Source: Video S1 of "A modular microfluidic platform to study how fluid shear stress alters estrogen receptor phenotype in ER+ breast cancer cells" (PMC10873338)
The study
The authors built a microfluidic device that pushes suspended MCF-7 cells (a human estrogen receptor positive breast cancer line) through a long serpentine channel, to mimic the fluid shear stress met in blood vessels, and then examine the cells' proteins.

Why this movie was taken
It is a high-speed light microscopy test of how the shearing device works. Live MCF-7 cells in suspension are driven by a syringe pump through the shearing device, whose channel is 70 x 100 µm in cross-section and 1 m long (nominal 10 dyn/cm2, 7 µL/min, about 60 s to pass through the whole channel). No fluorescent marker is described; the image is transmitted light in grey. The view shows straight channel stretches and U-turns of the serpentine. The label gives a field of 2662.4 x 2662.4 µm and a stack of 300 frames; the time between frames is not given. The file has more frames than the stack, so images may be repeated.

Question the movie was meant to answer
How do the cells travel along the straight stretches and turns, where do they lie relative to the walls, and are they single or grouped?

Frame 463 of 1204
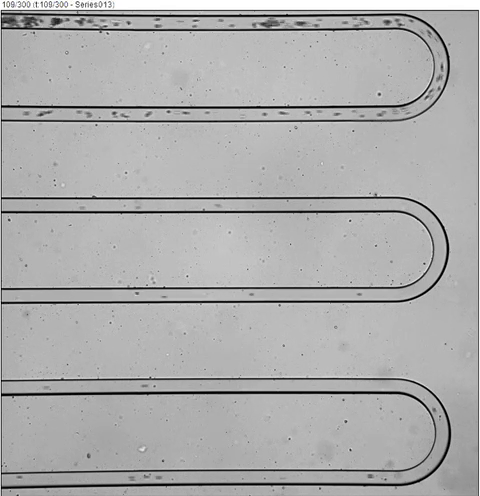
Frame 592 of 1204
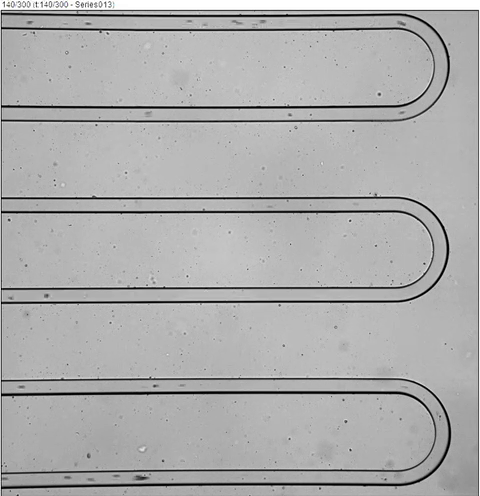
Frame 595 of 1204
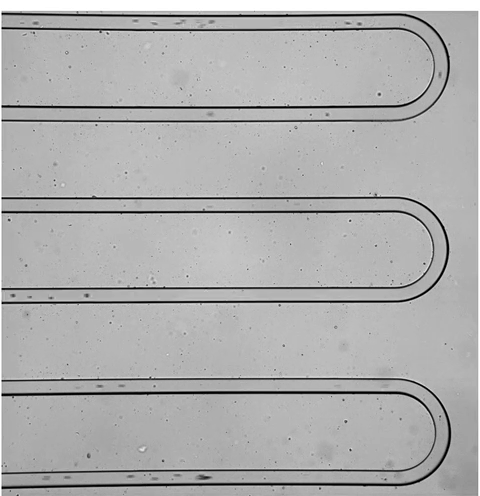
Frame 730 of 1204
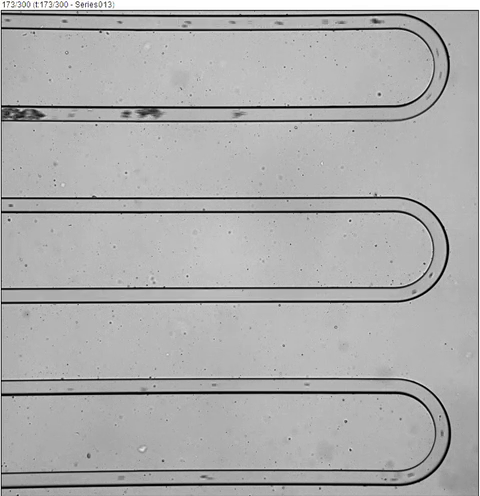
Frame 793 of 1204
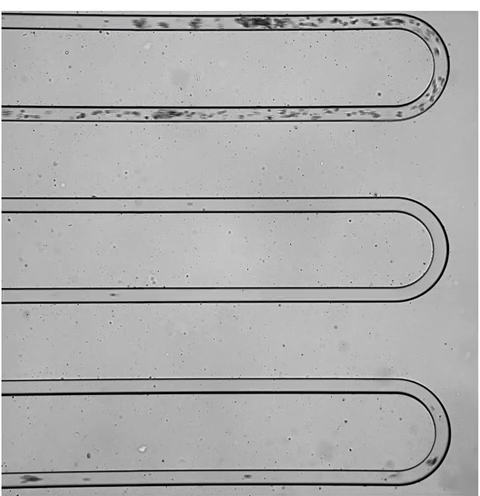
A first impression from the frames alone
Mixed-speed crowds look too compact to have travelled far, yet no matching crowd is seen in the loop upstream. Seen: the top-loop crowd at about 715-880 takes about 40 stack images to pass (label numbers advance about one per four file frames) and holds bodies moving at about 230 to over 300 µm per image, with a slow mass near its front. The middle loop shows no such crowd beforehand. Inference: if the loops are consecutive turns fed from bottom to top, the crowd left the middle loop before recording, so the hidden path is several centimetres. Over that distance the speed differences seen here should separate fast and slow bodies by a centimetre or more. Either crowds re-form, cells change depth and so average their speeds, masses slowed recently, or the loops are not simply in series. This challenges the idea that slow cells keep their depth along the metre.

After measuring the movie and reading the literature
Cell crowds mix fast and slow travellers
Tumour cells pushed through a long thin channel keep their own fast or slow speeds as far as the film can follow them, yet the two densest crowds hold mixed speeds behind a slow clump, and the film does not show how those crowds form.

The test that would settle the cause cannot be run: no crowd is filmed at two turns. The nearest test, whether cells accumulate behind a slow clump along the visible path, came out against a traffic jam (0 of 2 crowds).

What is seen holds up. After removing repeats and reading the labels, the top loop carries a dense crowd from image ~172 to ~205, about fifteen times darker than the middle loop. It contains bodies from 228 to 314 µm per image, and a slow, channel-wide mass leads its dense part. An earlier top-loop crowd also has a slow head. These are 2 of 11 sharp rises in darkness in the film.

One half of the puzzle is ordinary. The device is drawn as a single serpentine with 40 mm legs, leaving about 76 mm hidden between loops. That takes 201 to 343 images at the measured speeds, and the crowd arrives at image 172. It could not have been filmed in the loop upstream.

The other half remains. Sparse cells keep their speed across the U-turn: r=1.00 for 28 middle-loop bodies and 0.97 for 38 bottom-loop bodies. This supports, over about 5 mm and outside crowds, the idea that slow cells stay slow. If it held for the hidden path, a 40-image pulse should stretch to about 142 images over one loop. The crowd lasts about 35, so either it formed recently or cells inside it do not keep their speeds.

No cause is shown. A jam fits the slow head and the denser rear, but the rear did not grow, fast masses run ahead of both heads, one drew level with head 1 inside the field, none of four other masses at 48-50 px has a clearly denser rear, and bottom-loop bouts begin behind fast masses. Recent break-up fits the compactness and the sideways spread of cells, but no release was noticed, several masses do not trace back to a common recent origin, and changes around the heads stay within control range. Uneven feed is likely to contribute but should arrive more stretched.

The source paper reports mostly single, central cells at roughly uniform speed, from three tracked cells, and not these crowds; the Fig. S2 image could not be opened. The nearest opened work simulates trains behind slow infected red cells (PMC5937607). What is left as new is modest: two compact mixed-speed crowds in one film of this device, cause unknown.

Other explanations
TRAFFIC JAM BEHIND A SLOW, CHANNEL-WIDE CLUMP (about 20%). For: 2 of 11 sharp rises have a slow head near mean flow speed; behind head 1 darkness is 229-473, against 30-52 from 300 px ahead; slow-near, fast-far ordering in one crowd (weak); fast masses behind head 1 would reach it 12-19 mm downstream. Against: no growth in 0 of 2; a 52.3 px mass drew level with head 1 inside the field, although it may be a part of the head; fast masses already run ahead; 0 of 4 other masses at 48-50 px have a clearly denser rear (0.53-1.12); bottom-loop bouts start behind fast masses at 58-59 px (190 against 17; 255 against 78). The field shows only ~5 mm, so slow growth cannot be excluded.

PULSED FEED ALONE (about 25%): settling and clumps in syringe and tubing. For: sharp rises occur in all three loops. Against: should arrive stretched and fast-first after more than 76 mm. Group sorting is mixed: r=0.89 (n=5, slope 12.8 mm) in one middle-loop group, r=-0.18 (n=7) in another.

SPEEDS CHANGE ON THE HIDDEN PATH, by depth change or collision (about 10%): disfavoured for sparse cells by r=1.00 (n=28) and 0.97 (n=38) over ~5 mm; not tested inside crowds or over 76 mm.

LOOPS NOT IN SERIES OR PATH SHORTER THAN DRAWN (about 10%): drawing and photograph show one series channel; the field's place is not stated, and loop matching gave no peak at 81 mm.

REPEATED OR SPLICED FRAMES: present, removed, and cannot make a crowd.

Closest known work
NEAREST OPENED: PMC5937607 (passages): simulation in which slow malaria-infected red cells form trains, raise cell fraction upstream and leave near-void zones downstream. Same: slow body, denser upstream side. Differs: 10 µm vessels, high cell fraction, little effect at 20 µm; here tumour-cell clumps in a 70 x 100 µm channel, and no growth seen.

PMC13197843 (passages): breast cancer clusters break into smaller clusters and single cells at capillary bifurcations. Same: break-up in flow. Differs: needs bifurcations; our channel has none, and break-up is not seen.

PMC10145537 (passages): inertial migration of tumour cells and clusters; no crowding in the passages read.

PMC11314744 (passages): syringe sedimentation; stirring raises injected cells 2.5-fold; supports uneven feed.

PMC7200165 (passages): no queue behind slow cells in what was returned. PMC9994697: listed only.

LEFT AS NEW: only the description, in this device, of 2 compact mixed-speed crowds together with persistent single-cell speeds. Red-cell trains behind white cells are recalled, not found by the searches.

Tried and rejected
1. Top-loop upper leg first sampled off-axis, corrected. 2. Counting image changes drifted by 5-7; labels used. 3. First line search returned nothing. 4. Line search inside crowds: null too high (top 320 against 165; middle 54 against 1), so single speeds there were not used. 5. Large masses as leaders of crowds: no consistent rise behind them. 6. Loop matching: too few pairs, no peak at 81 mm. 7. Jam growth along the visible path: 0 of 2; the jam, my first choice, was dropped as leading account. 8. Changes ahead of and behind heads: within control range. 9. Fig. S2 image: could not be opened.

